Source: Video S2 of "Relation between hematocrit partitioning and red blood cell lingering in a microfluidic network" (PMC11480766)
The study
The authors drive rabbit red blood cells through a microchannel that splits in two, track each cell, and ask how cells that stay at the branch point ("lingering" cells) relate to how cells are distributed between and within the branches.

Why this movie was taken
It is one of three recordings at different cell concentrations; here the feeding hematocrit is 20% (about 6.3% measured in the channel). Washed New Zealand rabbit cells are suspended in a plasma-like, density-matched solution and pushed by constant pressure through a PDMS device. Unstained cells, inverted microscope, 40x air objective, a single view. The horizontal channel is the parent vessel; the upper and lower oblique channels are the two daughter vessels of a symmetric bifurcation. The apex is where the daughters' distal walls meet. Channels are 9.6 µm wide and 8 µm high; 0.16 µm per pixel. Recorded at 395 frames per second and slowed five times; no clock or scale bar is visible in the frames supplied.

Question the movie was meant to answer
How do individual red blood cells move, change shape and position themselves before, at and after the bifurcation at this hematocrit?

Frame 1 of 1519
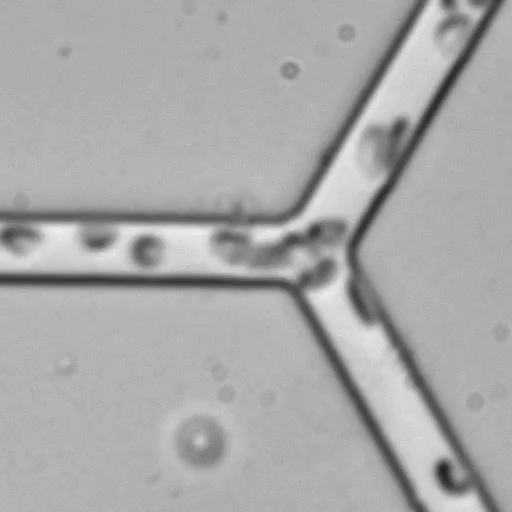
Rabbit red blood cells are being pushed from a parent microchannel into two equal daughters, a stand-in for a capillary branch. Each cell is a nucleus-free bag of hemoglobin whose spectrin-supported membrane bends easily, so it can fold or stretch as flow shears it. The cells are unstained, and their contrast comes from hemoglobin absorption and refraction. In microvessels generally, cells follow the fluid on their side of the dividing streamline, but their size and deformability make them deviate from it. A cell straddling that line near the apex, where flow stagnates, can linger and alter the paths of those behind it. The experiment probes how such lingering relates to the share and position of cells in each branch.

At this moment the cells are sparse and unevenly spaced. Three separate upstream cells ride mostly in the upper half of the parent, spanning over half its width, while a cluster of overlapping cells crowds the branch entrance. One elongated cell points toward the apex, another is at the lower daughter's mouth, and a third lies flattened along that daughter's distal wall, perhaps having just slid off the apex. Cells farther along both daughters, including a sharply curved one, also sit toward the distal walls, leaving the proximal sides mostly plasma-like fluid. One frame cannot show whether any cell is lingering.

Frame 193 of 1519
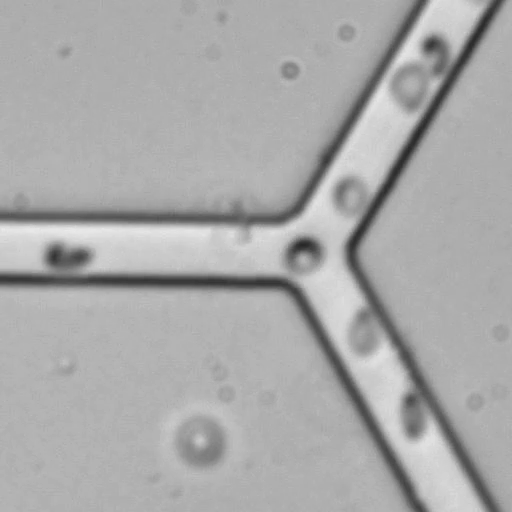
The bifurcation receives red cells in bursts, and two of them already linger at the apex. In the opening crowd one cell wraps the tip as a thin crescent and stays for about 50 ms while others pass on both sides, where a freely moving cell crosses the junction in about 5–10 ms. Opposing flow toward the two daughters probably balances across its body. It shifts slightly toward the lower side, then a train overlaps it and the stack of cells slides along the lower daughter's distal wall while the upper daughter is nearly empty, so the crescent probably leaves with that stack. Later a folded cell sits at the tip for about 30 ms, creeps onto the upper distal wall at under a fifth of mid-channel speed, then accelerates away. Neither hold is permanent.

Now the parent is almost empty, and a rounded, cup-like or tilted cell enters the junction near its midline, its branch still undecided. Such a cell probably straddles the dividing streamline, where small offsets or neighbours can tip the outcome. Daughter cells still favour the distal half, though some in the upper branch ride nearer its centre. Their varied outlines probably combine flow-induced bending with different viewing angles.

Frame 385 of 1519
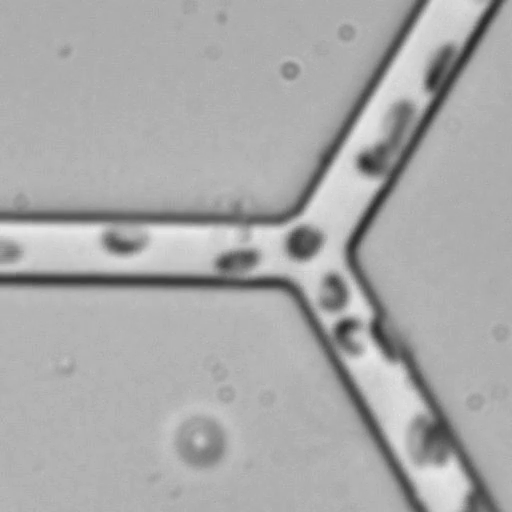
The red cells keep arriving in short trains separated by plasma-like gaps, so supply to the branch point fluctuates strongly. The parent fills with paired and overlapping cells, the junction and most of the lower daughter then empty, and another crowded train follows. Apex contact has different outcomes. Early on, one thin cell wraps the tip and slides off along the lower distal wall at under half of mid-channel speed. Soon after, an elongated cell lying just on the upper side of the apex keeps moving along the wall in full steps, so it touches without being held. No cell stays at the tip as the opening crescent did.

Now the lower daughter holds a thin cell pressed along its distal wall, with two curved cells on the proximal side of the branch. This departs from the usual distal bias, which persists farther downstream and in the upper daughter. The wall-hugging cell came off the apex a few frames ago and moves at about half the speed of freer cells. It may push neighbours across the channel, but cells entering along the parent's lower side could take the same proximal path. Another compact cell is in the junction, slightly toward the upper daughter, its branch still unknown.

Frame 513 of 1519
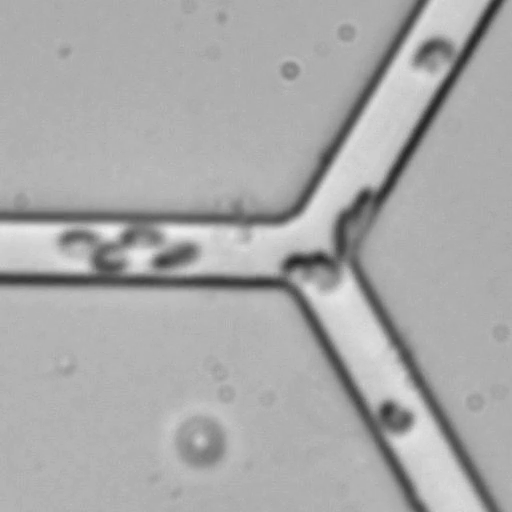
The branch point handles closely spaced groups of red cells, with the apex briefly bare between them. Early on, a broad, pale cell stretches along the lower daughter's distal wall just past the apex. Midway, one dark cell bends against the tip and creeps onto the lower distal wall over about 30 ms, joining a file of wall-bound cells. Now one elongated cell, or two overlapping, lies from the apex along the upper daughter's distal wall, in nearly the same place for about 20 ms. Both look like short holds, probably ended as diverging flow and wall shear draw the cells out; overlap hides their exact arrival.

An overlapping pair now crosses the lower daughter's mouth beside this wall-bound material, where crowding could alter its path. Farther downstream, the curved upper-daughter cell rides near mid-channel and the compact lower one slightly proximal, so distal bias varies with the cells' entry positions and probably their encounters. Four more cells follow, staggered across the parent, offering varied starting positions relative to the dividing streamline.

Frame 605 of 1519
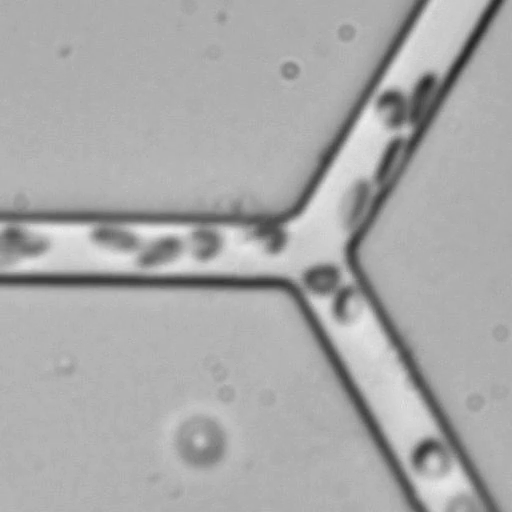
The branch point keeps processing closely spaced red cells, and its apex fills and clears repeatedly rather than holding a permanent plug. Several cells crowd the apex, then a thin cell trails from it along the lower daughter's distal wall. A face-on disc enters near the midline, cells flank both sides of the apex, and elongated, overlapping cells then bend around its upper side. The apex is now bare, while three elongated cells line the upper daughter's distal wall. The first slid off the apex without a long stop. The second crept there for about 20 ms, at roughly a third of its later wall speed, a short hold. The pale third turned in from the junction without pausing, so an elongated wall position alone does not identify a former lingerer.

A curved cell rides beside the leading wall-bound cell, toward the proximal side. The slower wall cell probably displaces it or narrows its path, but entry near the parent's upper wall could give the same position. Another dark cell now hugs that wall at the junction, so it will probably enter the upper daughter proximally. Two cells share the lower daughter's mouth, showing that both branches are being fed.

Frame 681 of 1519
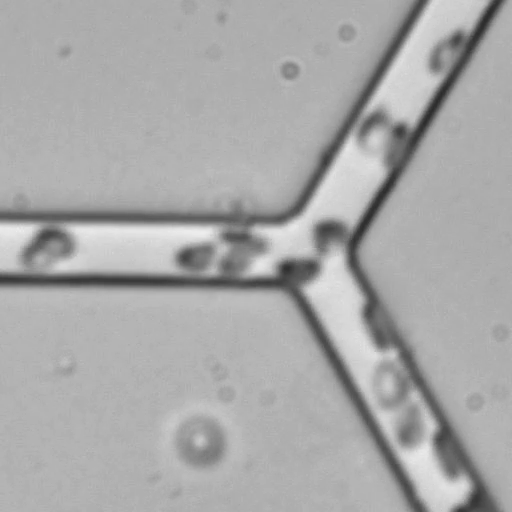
Cells leaving the apex slide off slowly and then speed up, again showing brief lingering. A thin cell stays bent around the apex's upper side for roughly 40 ms while another moves off along the lower daughter's distal wall. The thin cell then advances along the upper daughter's distal wall in lengthening steps, from about 0.1 to 0.5 µm per ms over some 30 µm. Freer cells pass it nearer mid-channel, where they travel at about 1 µm per ms, as expected if near-wall drag and low velocity hold it back until it drifts outward.

An overlapping pair next meets the apex almost head-on and turns off along the lower distal wall within about 20 ms, so contact alone does not ensure prolonged retention. The lower daughter then receives a dense train. It now carries two wall-flattened cells with a pale disc and a compact cell between them, nearer mid-channel, a spacing that crowding probably helps create. At the junction, one cell sits toward the upper daughter and another hugs the lower proximal corner, so their entry positions favour opposite branches.

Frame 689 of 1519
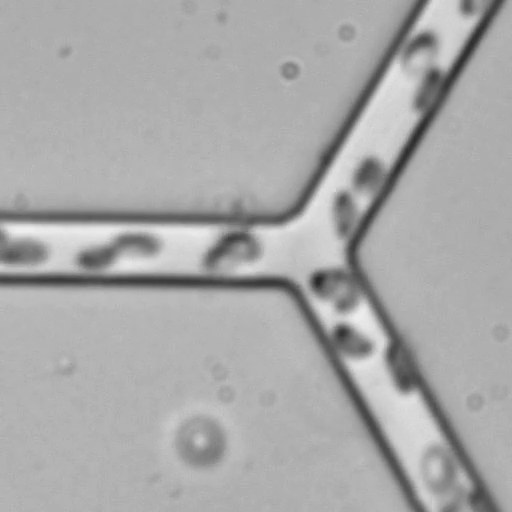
The bifurcation sorts a tight train of red cells by lateral position, with no prolonged stop at the apex. The cell above the midline enters the upper daughter and the one at the lower proximal corner enters the lower daughter, as their entry positions suggested. The trio behind them splits. Its upper member bends toward the apex, then straightens into the upper daughter, while the other two overlap and turn into the lower. They probably lay on opposite sides of the dividing streamline.

Cells travel about half as fast in the daughters as in the parent, as expected when flow splits between two equal channels, so slowing at the junction alone is not lingering. The flattened cell on the lower distal wall moves slower still, at about half the speed of the pale disc ahead. The disc pulls away while the proximal cell behind catches up, strengthening the case for near-wall retardation. The next parent cell keeps its asymmetric hooked shape, probably a stable flow-induced form.

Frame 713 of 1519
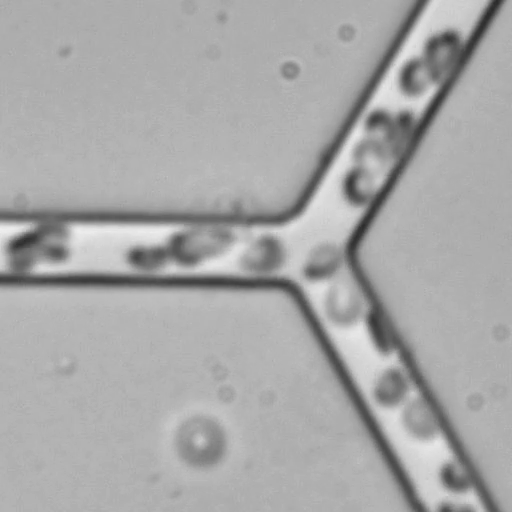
The slow, wall-bound cells let faster followers catch up, so the daughters form clusters that were not present at the branch point. Overlapping cells reach the apex, and a thin cell soon emerges along the distal wall on each side, fitting a group split by the stagnation point. The lower one first creeps, moving about a third as far as the compact cell passing it on the proximal side, then roughly doubles its step. That is good evidence for brief apex retention followed by release, though its arrival is hidden by overlap.

In the upper daughter, the wall cell also lags, and a curved cell draws level with it while another closes on the pair ahead. Staggered cells now fill both halves of that branch, weakening the distal bias. A pale, probably face-on disc follows the midline to the junction and turns into the lower daughter beside the released cell. The next cell sits before the apex, slightly toward the lower side, its branch unresolved.

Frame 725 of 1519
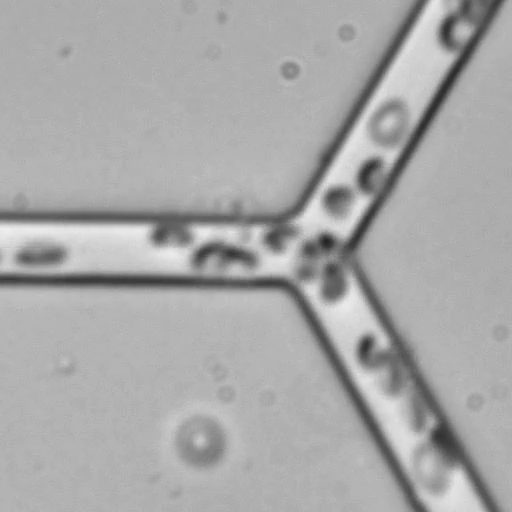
The branch point splits each tight group, and uneven speeds inside the daughters then rearrange it. The previously undecided cell enters the lower daughter, followed by the disc behind it. The next overlapping cells divide: a ring-like, probably face-on cell leads a dark curved one into the upper branch, while their compact follower turns into the lower.

In the lower daughter, the pale disc overtakes the wall-flattened cell, which covers roughly two-thirds of its distance per step. This is the clearest evidence yet for near-wall retardation, and two later cells close up behind the slow one. The dark curved cell in the upper daughter likewise lags its partner after passing close to the apex.

A dense cluster then reaches the junction. Its upper member enters the upper daughter and another cell enters the lower, while a near-midline cell probably contacts the apex; overlap and the short view leave lingering unresolved. The next hooked cell hugs the parent's upper wall, favouring the upper branch.

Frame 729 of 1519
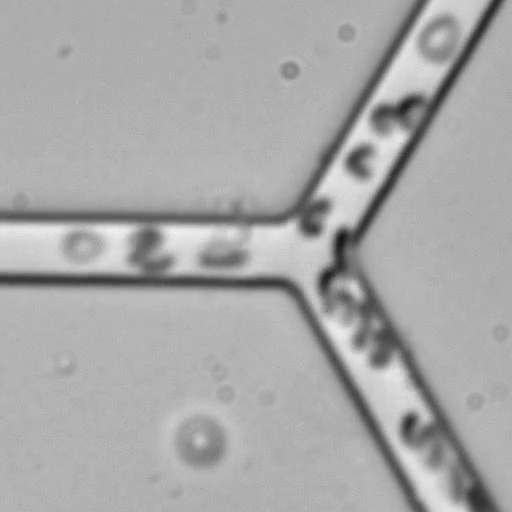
A red cell now appears to linger at the apex while its neighbours clear the branch point, which partly resolves the uncertainty in the last note. Its dark upper end stays beside the apex as the other cells move a cell length or more. Midway, the material there is drawn across both daughter entrances, longer than the channel is wide. That is probably two overlapping cells, because the lower part then leaves with the lower-daughter train while one cell-length piece remains. Opposing pulls on a cell straddling the dividing streamline would explain the hold, and its eventual branch is still open.

The arched pair turns into the lower daughter past this cell, touching or overlapping its lower end, so the retained cell may push followers proximally. The hooked cell rounds the upper proximal corner, as its wall position suggested. In the upper daughter, the dark distal-side cell lags and its follower draws almost level, again fitting near-wall retardation.

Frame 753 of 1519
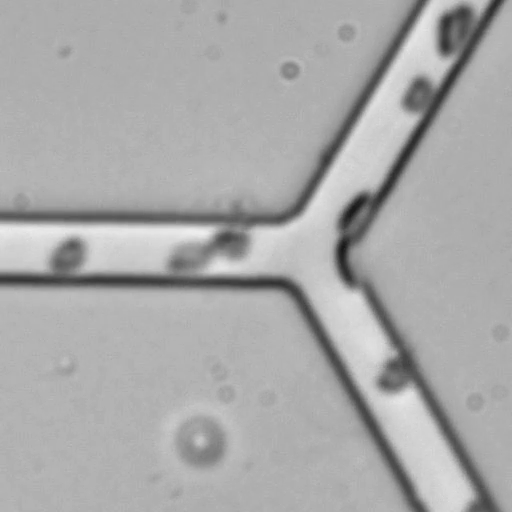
The red cell at the apex is now a clear case of lingering, settling the earlier uncertainty. It stays bent around the tip as a thin crescent while at least six followers pass on either side. Opposing flow toward the two daughters probably balances across its flexible body. Its lower end now reaches slightly farther past the tip, hinting at slow slippage toward the lower daughter, though it is not released.

The lingering cell does not block the fork: a pale disc takes the lower daughter, the overlapping group behind it divides, and a curved cell takes the upper. A later pair also splits. Its compact member turns into the lower daughter, while its pale partner flattens alongside the lingerer, then slides along the upper distal wall at under half the speed of cells ahead, probably held back by contact and near-wall drag. Several passed cells still ride centrally or distally, so the suggested proximal displacement is not consistent. Another pair approaches.

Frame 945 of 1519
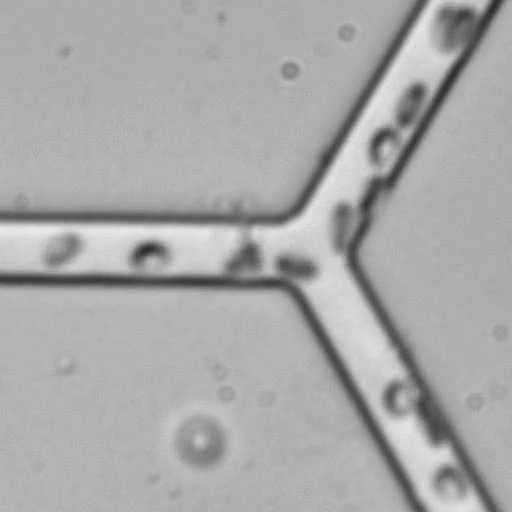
The lingering red cell lets go into the lower daughter, the branch its earlier slippage hinted at. It wraps the tip for about 0.1 s in all, then slides along that daughter's distal wall as a thin, dark strip. Its release is gradual: it creeps at under 0.2 µm per ms at first and reaches only about 0.4 some 30 µm on, while followers pass it nearer mid-channel. One end probably gains enough drag to pull the rest of the flexible body off the stagnation point, but the slow layer at the wall still holds it back.

Supply stays bursty. The apex empties, then a crowded train keeps it occupied for about 90 ms, one cell replacing another. A crescent spans the tip in the middle of this relay, and cells peel off along both distal walls; overlap hides how long each stays.

Now a thin, uneven cell clings to the upper distal wall just past the bare apex, with a pale cell alongside. It has crept off the tip at about 0.2 µm per ms, so it too was briefly held. A flattened cell lines the lower distal wall beside a mid-channel disc. Both pairings fit wall-held cells leaving neighbours to pass more centrally. Two cells approach along the parent's lower half, favouring the lower daughter.

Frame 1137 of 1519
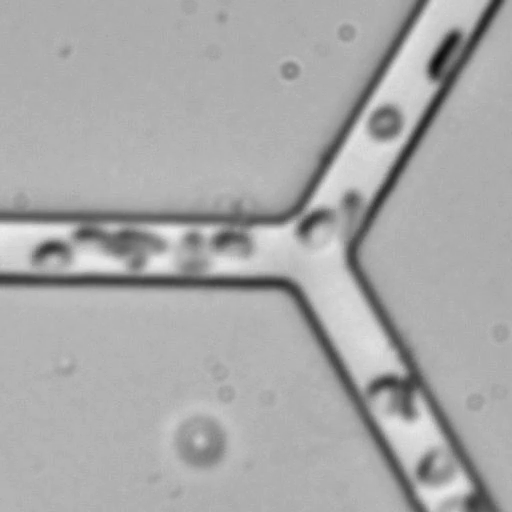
The branch point returns to brief, repeated apex encounters, with no cell held as long as the earlier crescent. A pale cell touches the apex's upper side, and later three cells bend around the tip in a chain reaching into both daughters. Each time the apex is bare by the next view, so the hold depends on how a cell arrives and balances, not on contact alone.

Now a thin cell extends into the upper daughter, its rounded front leading and its tapered rear still near the apex. It is probably being drawn off the stagnation region, faster flow pulling its front while the rear lags. A curved cell enters on its proximal side. A similar pairing recurs in the lower daughter, where arched cells ride beside thin distal-wall cells, supporting near-wall retardation, though contact could also pair them.

Supply remains bursty: after nearly empty gaps, a dense, staggered train approaches, mostly in the parent's upper half, favouring the upper daughter. Hooked outlines recur, fitting the asymmetric "slipper" shapes known from narrow channels.

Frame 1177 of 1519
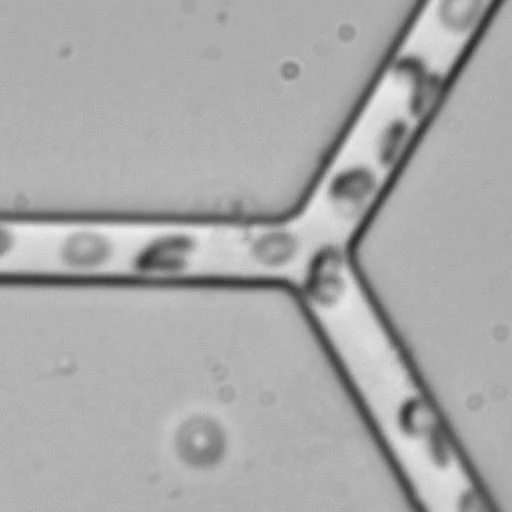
The branch point divides the dense train without a lasting hold. At least three red cells, including the leading hooked cell and the trailing ring-like one, enter the upper daughter as their starting side suggested, while an arched cell and a thin wall-bound one take the lower. Cells on one side of the parent therefore do not all go together; crowding near the dividing streamline probably helps split them. A dark cell then bends at the apex with a pale cell below it, but the apex is soon bare.

Thin cells along both distal walls fit releases from this region. The upper one covers about two-thirds of its neighbours' distance per step, and in the lower daughter a hooked cell on the proximal side gains on the thin cell ahead. This supports near-wall drag forming pairs after the fork. Now an overlapping pair turns into the lower daughter by its proximal corner, while a pale, probably face-on disc follows near the midline, its branch undecided.

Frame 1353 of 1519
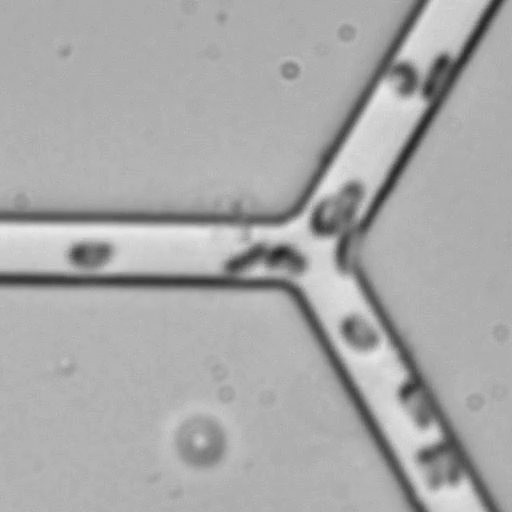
The branch point is splitting another series of red cell bursts, and its supply favours each daughter in turn. Early on, a dark cell bends against the apex for about 30 ms while neighbours pass on both sides, then creeps onto the upper distal wall and accelerates. Partway through, the upper daughter holds a file of cells while the lower is almost empty; later trains refill the lower. Two cells then stand side by side at the apex and clear quickly.

Now a thin cell bends around the apex in the crescent posture of the earlier lingerer, probably pulled toward both branches. It was left there when its overlapping neighbours slid into the lower daughter, and it has kept its place for about 30 ms while others pass, so it is lingering. An overlapping pair enters the upper daughter beside it, toward the proximal side, as crowding by the apex cell could cause. Yet a curved cell had taken a similarly proximal path when the apex looked bare, so entry position may suffice. Overlapping cells along the lower distal wall again fit near-wall pairing. Two more approach in the parent's lower half, favouring that branch.

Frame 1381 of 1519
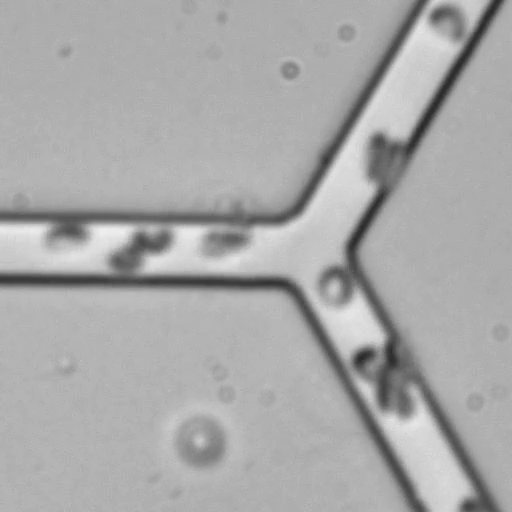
The crescent red cell leaves into the upper daughter after about 60 ms at the tip, unlike the earlier long-held crescent, which left into the lower one. It first creeps around the tip onto the apex's upper side, then lengthens its steps along the distal wall. A small imbalance in drag probably tips it one way, after which faster flow farther from the stagnation point pulls it free. Meanwhile the pair and compact cell from the parent's lower half enter the lower daughter, and a curved cell overtakes the lingerer nearer mid-channel.

An overlapping train then splits. One pale cell touches the apex's upper side and catches the released cell, forming a new cluster. Others fan out into the lower daughter, where a compact dark cell closes on them. The apex is now bare. The arched cell behind, near the midline, now appears as a ring in the lower daughter, probably having rotated in the turning flow. The next cells approach mainly in the parent's upper half.

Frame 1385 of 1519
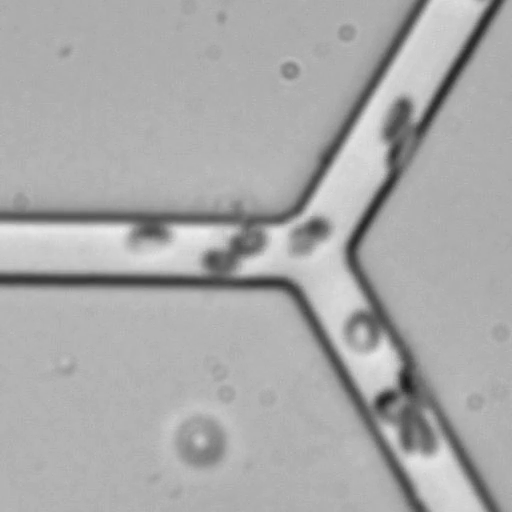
The daughters are already reshaping the groups they received, because red cells at different distances from the wall travel at different speeds. In the upper daughter, the pale follower that caught the former apex cell has now slid past it and leads, so that cluster was a passing encounter. In the lower daughter, the thin dark cell on the distal wall covers about three-quarters of the step of its paired neighbours ahead and of the compact curved cell beside it, again fitting near-wall drag. The ring-like cell behind moves slightly faster than all of them and closes the gap, perhaps because it rides nearer the fast centre.

The apex stays bare. The leading pale-and-dark cell, or overlapping pair, slows on entering the wider junction and tilts, with its dark front pointing into the upper daughter, where it will probably go. Behind it, the staggered pair closes up, its upper member now ring-like after a probable rotation, while the arched cell along the upper wall keeps its shape and moves somewhat slower.

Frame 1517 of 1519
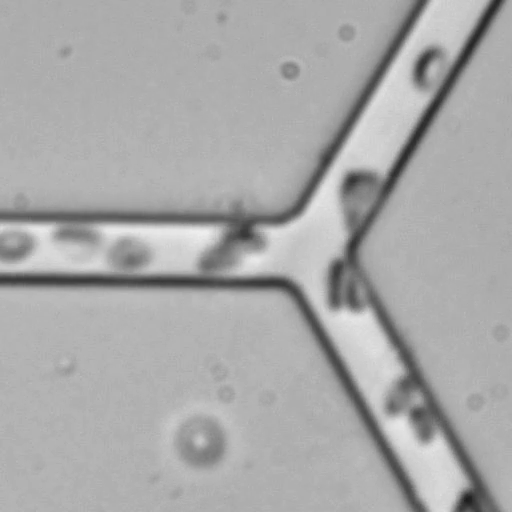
The branch point ends the recording as it has mostly worked, dividing bursts of red cells through short apex encounters. The pale-and-dark cell enters the upper daughter as its tilt suggested, the staggered pair behind it splits between the branches, and the arched cell along the upper wall also goes up. A dark cell then touches the apex while a pale one stretches along the lower distal wall, and the tip clears. A single cell later leans against the apex's lower side, and two pairs meet the junction in turn. Cells that touch the tip keep creeping and leave within about 25 ms, so none is held like the earlier crescents.

Now a teardrop-shaped cell points its broad front into the upper daughter, its narrow rear still at the apex. Faster flow probably pulls the front while the stagnation region holds back the rear, stretching the flexible membrane. Two elongated cells beside the lower side of the tip are turning into the other branch, so this group is splitting. Another train follows: partitioning here stays intermittent, and holds as long as the crescents' are uncommon among the many cells that pass.

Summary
The flow carries deformable rabbit red cells to a fork, where their position relative to the dividing streamline largely sets their branch. Near the apex, opposing flows can stall a cell.

With each movie frame one recorded frame, the sequence spans about 3.8 s. Cells arrived in uneven bursts, so the daughters were fed unequally from moment to moment, although over the whole movie their cell-related contrast was nearly equal (upper to lower about 1.04). Three cells wrapped the apex as crescents while followers passed on both sides: about 50 ms at frames 7–28, probably leaving into the lower daughter; about 0.1 s at 727–769, leaving into the lower; and about 60 ms at 1342–1366, leaving into the upper. Shorter holds of about 30–40 ms, near frames 130–142, 619–634 and 1198–1210, all ended in the upper daughter. A crowded relay kept the apex occupied at 895–931. A free cell crosses the junction in about 5–10 ms. In frames 681–725 (1.7–1.8 s), groups split by lateral position, and wall-hugging cells were overtaken. The last view (1517, 3.8 s) shows a teardrop cell with its rear still at the apex.

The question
The movie answers this partly. Before the fork, cells travel at about 2 µm per ms, singly or in staggered trains, as hooks, arches or rings, in either half of the parent (605, 1177). At the fork, lateral position usually predicts the branch (681–689, 1385–1393), but crowded trains starting on one side can split (1137–1177). Apex cells bend into crescents or stretch (7–28, 727–769, 1342–1366, 1517). Afterwards, cells move at about 1 µm per ms in mid-channel and 0.7–0.8 beside the distal wall. They sit mainly distally, though central and proximal positions also occur (385, 605, 713). A cell just released from the apex is slower still, starting near 0.1–0.2 µm per ms and gaining speed over some 30 µm (625–670, 766–808). Overlap hides many identities, individual cells were not counted, and proximal displacement by lingerers was inconsistent (753).

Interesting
1. Daughter cells form and dissolve clusters after the fork (713–725, 1381–1385), so trains there need not reflect parent spacing. Released lingerers are passed by several followers (784–802), so one hold can reshape spacing well downstream. I am confident of the overtaking, less so that near-wall drag is the whole cause. Tracking speed against wall distance, including depth, would test it.

2. An arched parent cell becomes a ring at the fork (1378–1381), suggesting that turning flow rotates it and may reset its shape or wall distance. Its identity is reasonably secure, but rotation is of moderate confidence, because a ring may be a face-on disc or a reshaped cell. High-speed imaging from two angles would separate these.

3. Crescents left into both daughters, the two that slipped toward the lower side leaving or probably leaving that way, and many other contacts cleared quickly. Small differences in balance or passing neighbours may set hold time and exit side. Confidence is low with so few cases. In living microvessels, artificially stiffened red cells linger less than healthy ones (PMC13351919), so tracking normal and mildly stiffened cells here, isolated and crowded, would separate deformability from crowding.

